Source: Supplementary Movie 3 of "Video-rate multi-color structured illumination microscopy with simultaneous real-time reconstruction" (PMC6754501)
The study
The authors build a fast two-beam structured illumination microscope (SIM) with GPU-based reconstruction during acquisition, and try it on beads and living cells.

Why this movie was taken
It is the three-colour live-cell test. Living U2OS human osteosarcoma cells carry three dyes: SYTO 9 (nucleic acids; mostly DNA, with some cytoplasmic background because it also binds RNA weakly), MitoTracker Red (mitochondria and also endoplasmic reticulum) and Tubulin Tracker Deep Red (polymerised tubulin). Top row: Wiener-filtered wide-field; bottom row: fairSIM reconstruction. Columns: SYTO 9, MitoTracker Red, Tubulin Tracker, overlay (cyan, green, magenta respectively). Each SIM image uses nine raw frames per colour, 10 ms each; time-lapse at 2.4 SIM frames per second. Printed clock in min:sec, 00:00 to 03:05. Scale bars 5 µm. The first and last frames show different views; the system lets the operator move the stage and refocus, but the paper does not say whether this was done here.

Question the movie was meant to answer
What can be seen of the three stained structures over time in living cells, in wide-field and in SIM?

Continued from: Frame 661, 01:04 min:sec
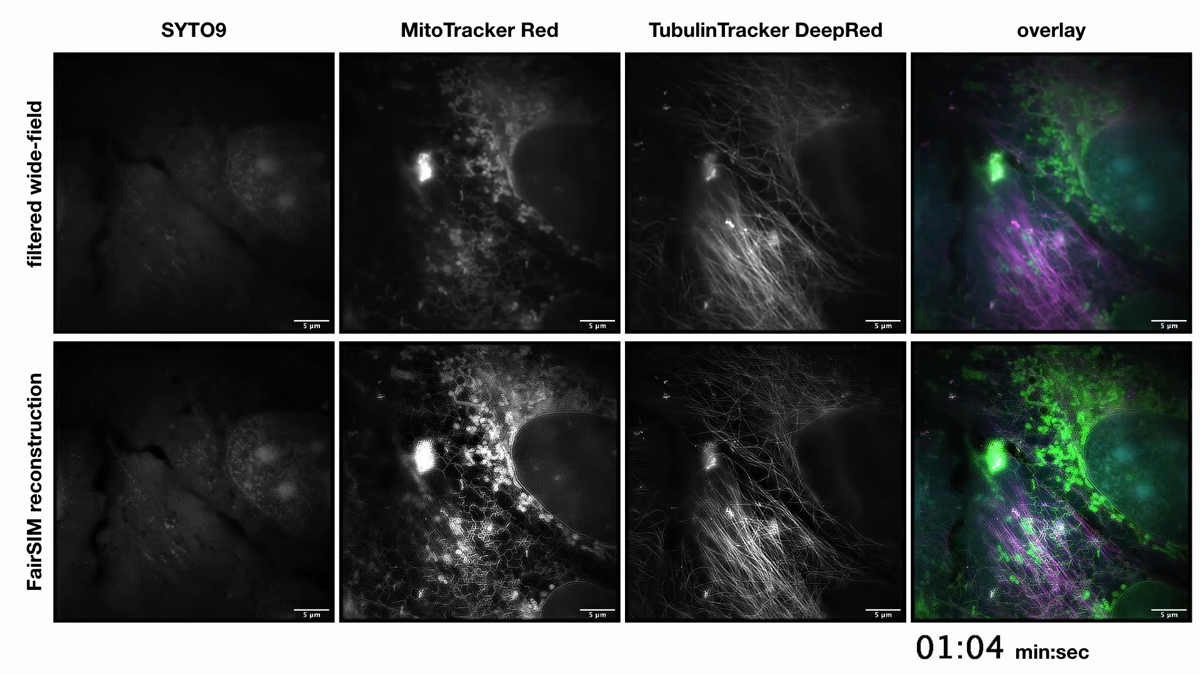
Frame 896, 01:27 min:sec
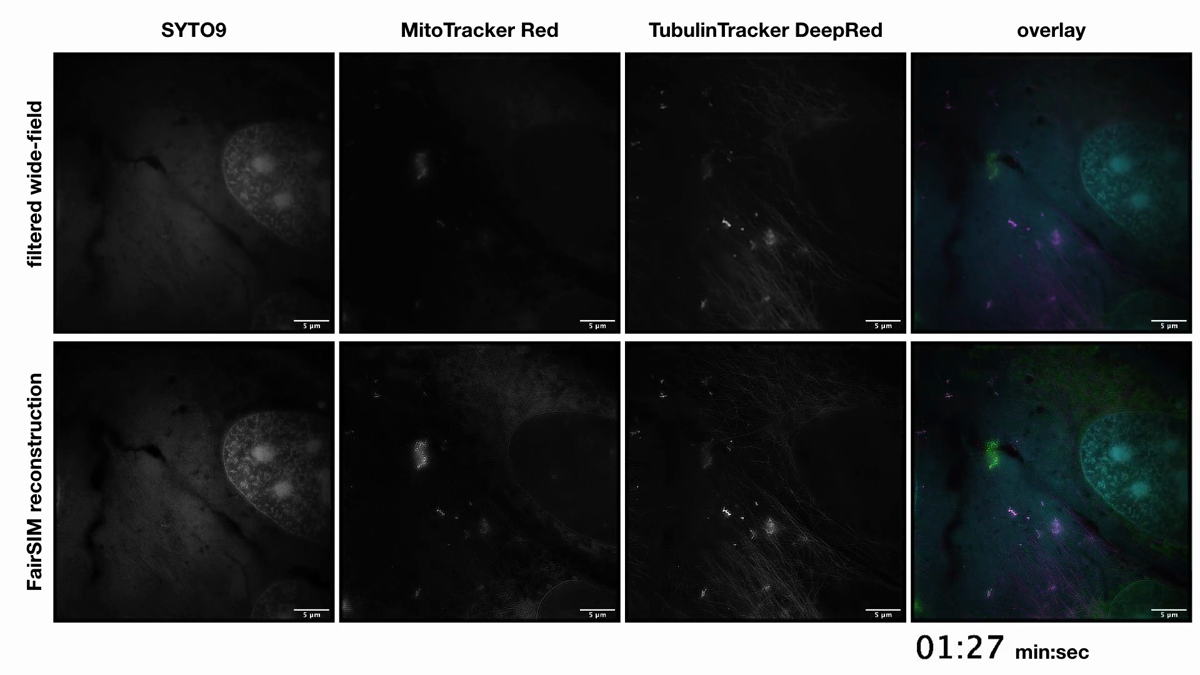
The cells hold their arrangement for 23 seconds, while nucleic-acid staining strengthens a little as the other two labels fade. SYTO 9 rises by about 15% in the nucleus over the interval, and by a similar amount in the cytoplasm within about ten seconds, after which the cytoplasm declines slightly. The nucleus ends with a clearer chromatin mesh, a bright rim and two probable nucleoli. Microtubule paths and nearby tubulin-channel spots stay in place, so a large focal shift is unlikely, and a sideways drift of about 0.3 µm toward the better-lit centre could account for only a small part. Faint cytoplasmic specks that partly overlap MitoTracker at first disappear, so some SYTO 9 may leave mitochondria. Because nucleus and cytoplasm rise together, simple transfer from one to the other does not explain it; continued uptake or relief from quenching by MitoTracker would also fit.

MitoTracker leaves the rounded mitochondria fastest, mostly by 01:11, while a fine ER-like haze and nuclear outline linger. Bleaching remains likely, but mitochondria are easily photodamaged (PMC8161535), so local depolarisation with dye release cannot be excluded. Before they fade, the mitochondria shift no more than about 0.2 µm relative to the cell in two seconds. Microtubules dim more slowly along fixed paths, without visible retraction. The compact mass persists longest in MitoTracker, supporting aggregated dye or debris.

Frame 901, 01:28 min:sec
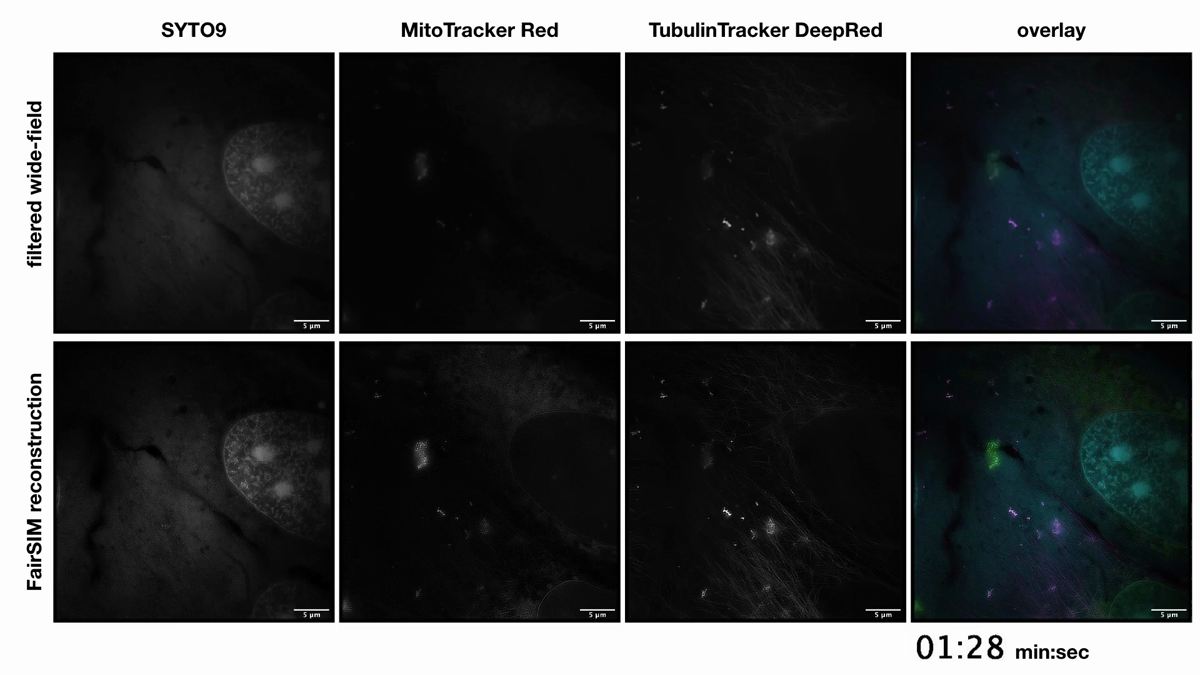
The cells did not visibly change in this second: chromatin, the two probable nucleoli, the clefts between neighbours and the microtubule paths all keep their positions. In other animal cells, microtubule ends typically grow only a few tenths of a micrometre per second, so slight growth among these dim, overlapping filaments could go unseen. Any further MitoTracker loss from the ER-like haze is too small to separate from frame-to-frame flicker.

The still view does offer a comparison between nuclei. The neighbour's nucleus, only partly in view at the edge, keeps a crisp MitoTracker-stained envelope yet shows much weaker SYTO 9. Its sharp outline makes defocus alone an unlikely cause. If light is weaker at the edge, less bleaching of MitoTracker and less light-driven movement of SYTO 9 into the nucleus would fit, but weaker excitation or unequal dye uptake between cells could also explain it.

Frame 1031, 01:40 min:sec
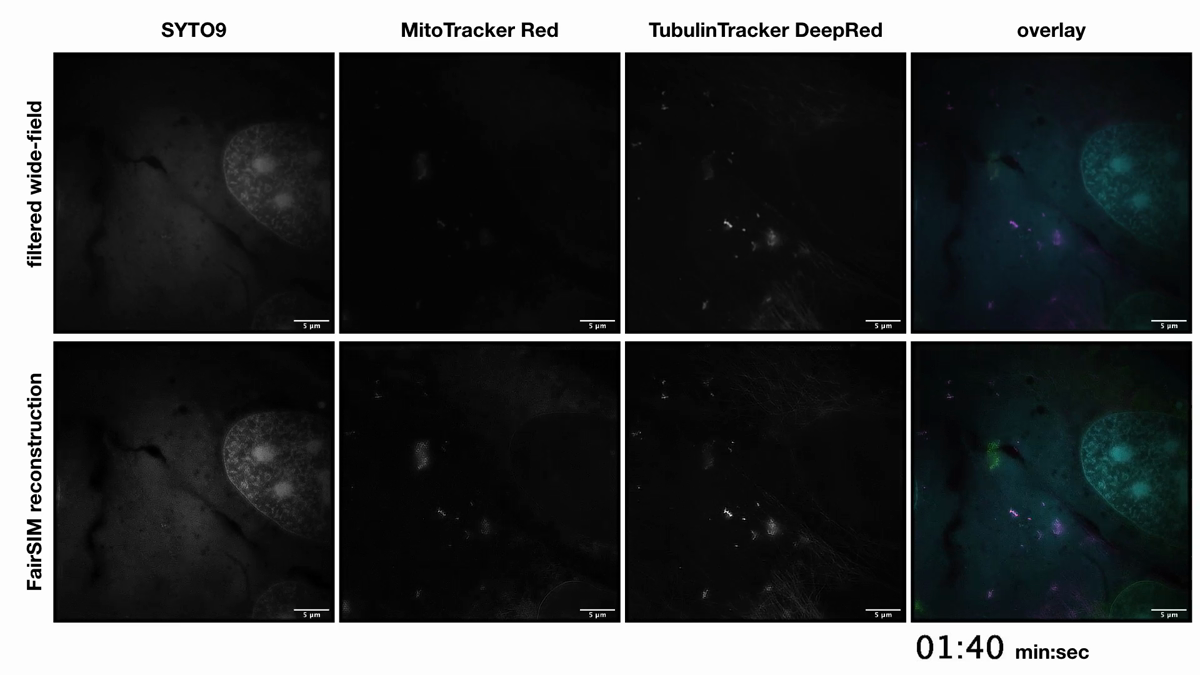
The cells keep their interphase layout for these 12 seconds while the two fading labels run down further. The microtubules dim gradually along unchanged paths, and by 01:40 filaments remain clearest near the edge of the view, in the neighbour below the cleft and faintly around the nucleus. Uniform fading without retracting ends again favours bleaching. Ends growing at a few tenths of a micrometre per second could advance a few micrometres in this time, yet none is evident; taxane stabilisation would explain that, though dim filaments could hide it. The lack of signal recovery suggests that fresh probe is not replacing bleached probe quickly.

The MitoTracker outline of the neighbour's nucleus now fades too, as does the compact mass, which fits a large dye load bleaching slowly. The tubulin-channel spots stay bright and fixed. SYTO 9 stops rising noticeably, with chromatin and probable nucleoli in place, so its earlier redistribution or uptake may be nearing equilibrium.

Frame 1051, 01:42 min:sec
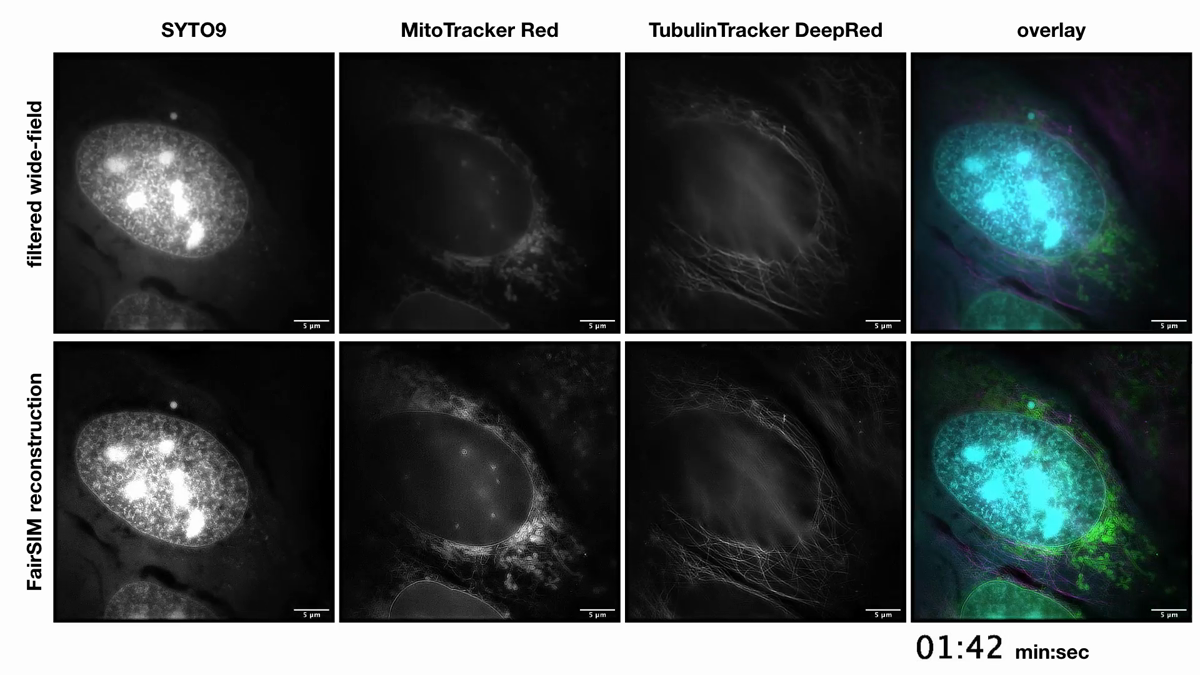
This is the same interphase nucleus, carried about 21 µm toward the centre of the view by a stage move at about 01:41. Its chromatin pattern, two of its probable nucleoli and the neighbour's nucleus below the cleft all reappear with the same shift. The strong MitoTracker and microtubule signals lie on the far flank, previously out of view, while the exposed flank stays faint; this is unbleached cytoplasm of one cell, not recovery.

SYTO 9 now fills about five probable nucleoli within a dense chromatin mesh. Both this nucleus and its neighbour are several times brighter than at the edge a second earlier, so the strength of the light, rather than dye uptake, explains most of that difference. A round SYTO 9 body, roughly 1 µm across, lies just outside the nucleus and could be a micronucleus, which chromosomally unstable lines such as U2OS often carry, or a dye particle.

Microtubules curve around the nuclear flanks in loose bundles, and blurred tubulin signal across the nucleus suggests more filaments above or below it. Along the far flank, ER-like membrane and clustered, beaded mitochondria crowd the envelope. Small MitoTracker points within the nuclear outline may be envelope invaginations seen end-on. MitoTracker already fades slightly by 01:42 while the structures hold still.

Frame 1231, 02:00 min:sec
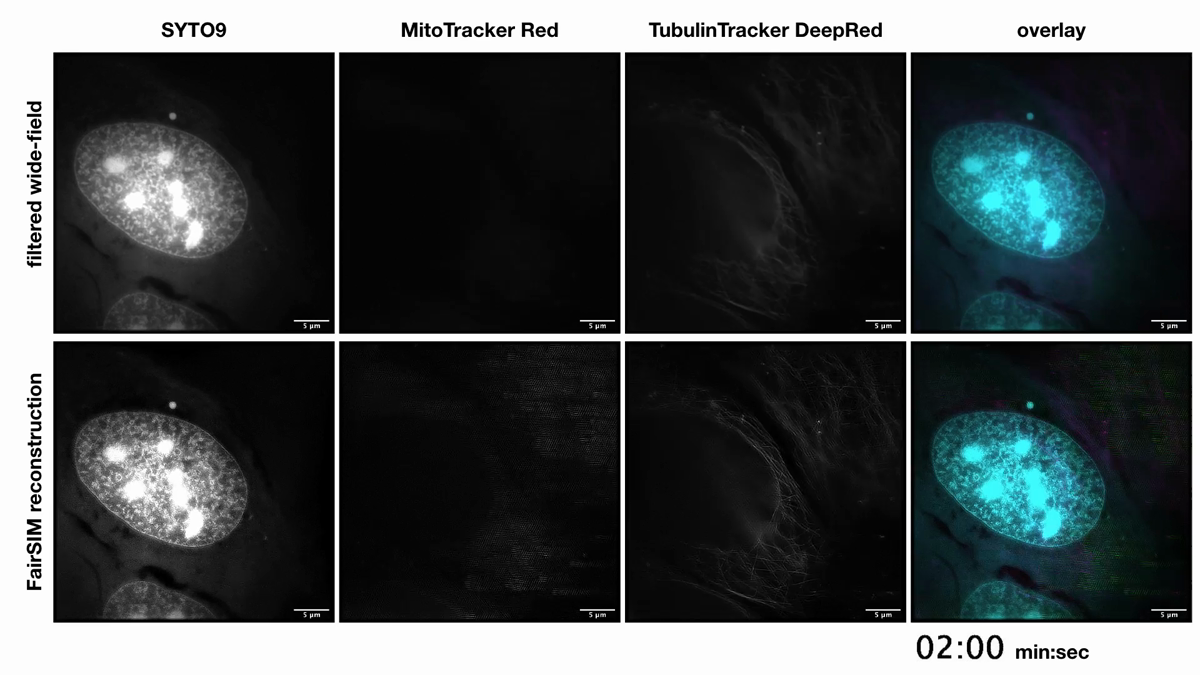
The cell keeps its interphase layout for 18 seconds while MitoTracker runs out. The label falls steeply by 01:48, last visible in the mitochondria clustered beside the nucleus, and is almost gone by 01:57. The points within the nuclear outline fade along with the envelope, compatible with invaginations. Microtubules dim more slowly along fixed paths, again favouring bleaching.

The different microtubule pattern at 02:00 is not remodelling. The known filaments and a tubulin-channel spot have shifted together by roughly 6 µm, while SYTO 9 still shows the nucleus in place, so the stage probably moved between these exposures. Patterned MitoTracker signal fits motion during its raw frames. Filaments now nearer the centre, along the nuclear flank and in the neighbour, look brighter, as expected if they had bleached less at the dimmer edge.

SYTO 9 gains about 4% in the first second or so and then stays level in this nucleus, its neighbour and the cytoplasm. Both nuclei had already been under the light in the previous view, so this stability would fit a rise that happens only early in an exposure. The round body outside the nucleus stays fixed, leaving micronucleus or dye particle open.

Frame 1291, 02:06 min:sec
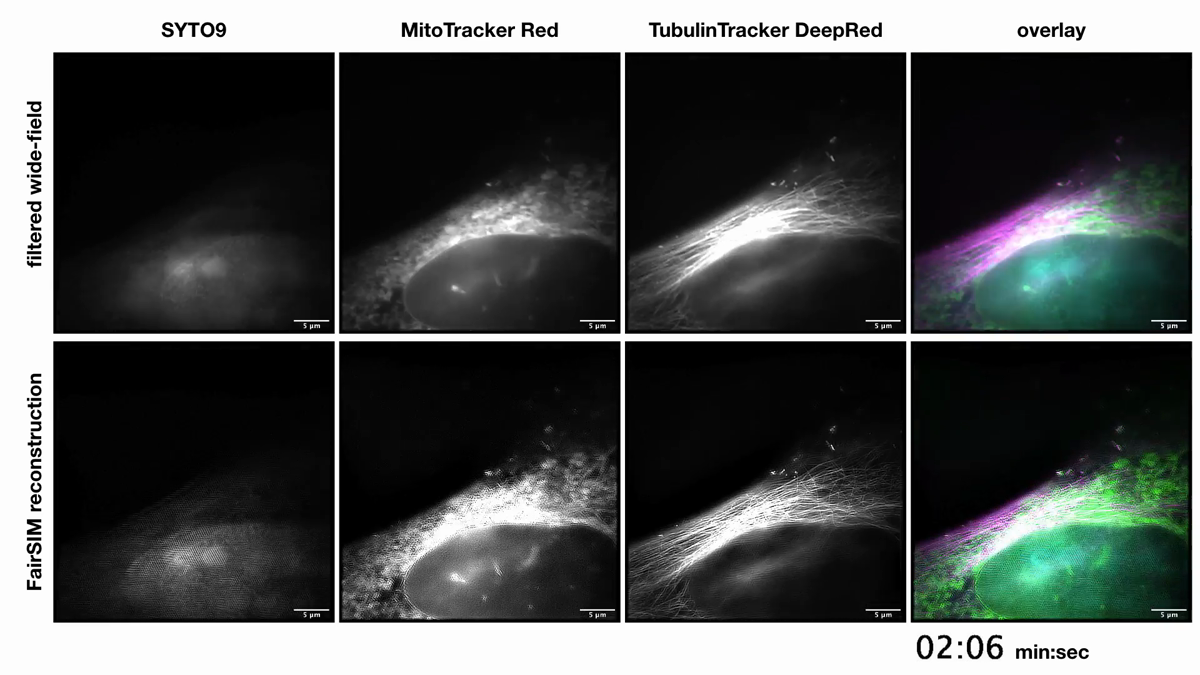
Another interphase cell comes into view after a stage move. A neighbour seen at 02:01 still has strong MitoTracker and microtubule labels, a second after both were nearly gone in the exposed cell, which again supports local bleaching. By 02:04 the new cell is briefly at rest, its nucleus close to what looks like a free margin. Microtubules run through the narrow cytoplasm between them as a thick, nearly parallel bundle and splay beyond the nucleus. Such bundling probably reflects confinement and cell elongation, perhaps strengthened by the taxane-based probe.

MitoTracker-rich ER and mitochondria pack the same corridor. Bright points and short lines within the nuclear outline are probably envelope invaginations, or membrane lying over it. Several tubulin-channel spots, also in MitoTracker, lie outside the main filament array, which favours dye deposits.

SYTO 9 resolves granular chromatin and a probable nucleolus at 02:05, then blurs at 02:06 while microtubules stay sharp. Chromatin could not disperse so quickly. The filaments and nucleus have shifted by about 6 µm and the nucleolus appears doubled along the same direction, so the stage was moving during the SYTO 9 exposures and had paused by the time the microtubules were recorded.

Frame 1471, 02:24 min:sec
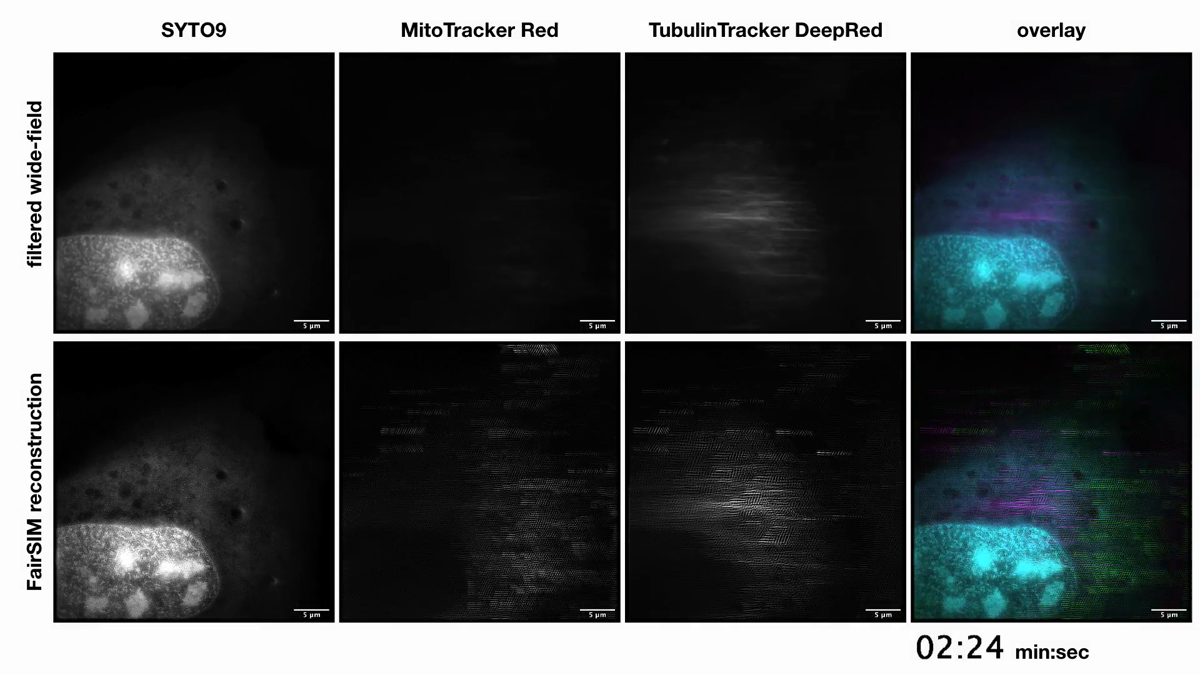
The stage has carried the view another 15 µm or so along the same interphase cell, reaching the nuclear tip by 02:07; the envelope and several dye deposits shift together. Its microtubule bundle loosens into a fan here, where more cytoplasm lies beyond the nucleus, supporting confinement as one cause of the tight bundling seen earlier.

SYTO 9 again resolves granular chromatin and about five probable nucleoli, and the nucleus brightens by about 10% in the first several seconds. Some round cytoplasmic spaces exclude it, and at least one also excludes MitoTracker, so these may be vacuoles, large endosomes or lipid droplets. Rounded, partly ring-like MitoTracker bodies crowd the nuclear tip, probably swollen or fragmented mitochondria.

MitoTracker halves in little over two seconds, falls steeply by 02:12 and is nearly gone by 02:21; near the bundle its faint remainder follows the microtubules, as tubulin-dye bleed-through or ER on the tracks would. Microtubules dim slowly along fixed paths until 02:17, again favouring bleaching. At 02:21 other filaments sharpen and some spots vanish, more likely a small focal change than growth. At 02:24 stage motion smears MitoTracker and tubulin; the nucleus, probably exposed before those colours, stays sharp.

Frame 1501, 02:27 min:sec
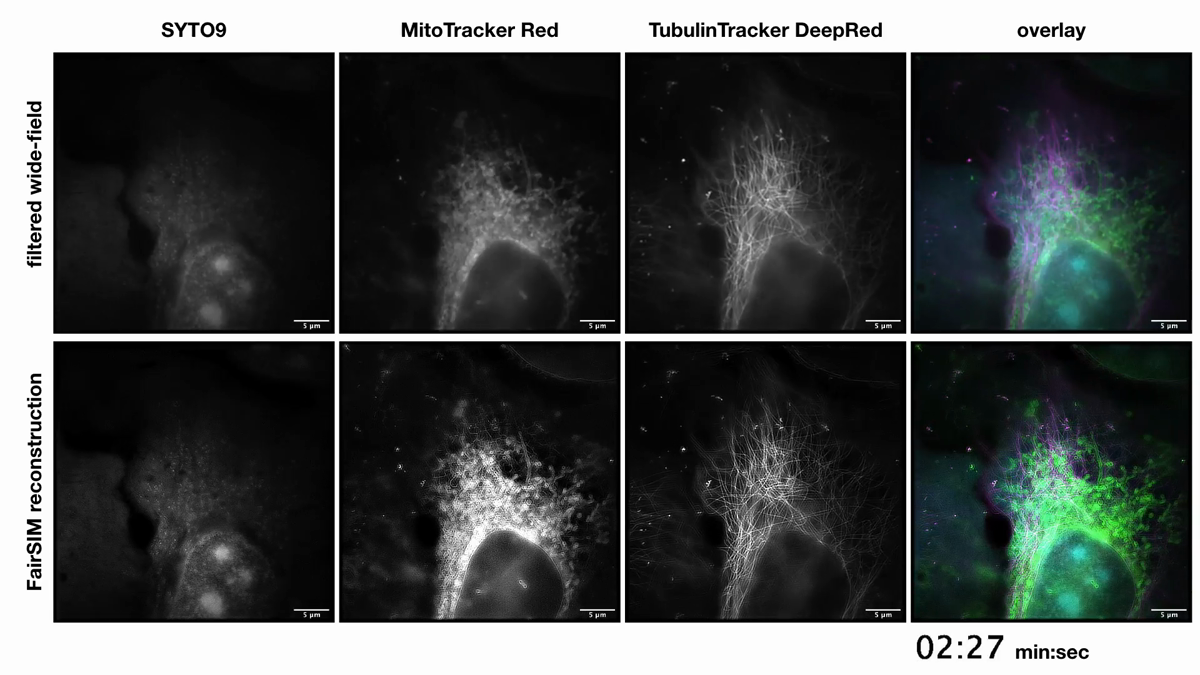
The stage has moved in steps across a cell border to a fresh interphase neighbour, settled by 02:26. On the way, the exposed cell's far cytoplasm still shows strongly labelled mitochondria and microtubules, so its earlier losses were local, again favouring bleaching. The two cells meet along a cleft that widens into an oval gap. Beside it, the new cell's microtubules squeeze past the nucleus as a bundle, then fan and cross beyond its tip, again consistent with confinement. Clumped MitoTracker bodies, probably mitochondria with ER between them, crowd that tip, while many filaments reach farther out. Short MitoTracker rods within the nuclear outline may be envelope folds.

SYTO 9 is weak in this nucleus apart from a few probable nucleoli, and its cytoplasmic signal is grainy and streaked along the mitochondria-rich flank, whereas the long-exposed cell has a smoother haze. The grains partly coincide with MitoTracker structures, so some SYTO 9 probably sits in or on mitochondria in cells the light has not yet reached, although MitoTracker bleed-through could contribute. Comparing nuclear brightness between the two cells is less safe, because the light is uneven across the view and uptake may differ.

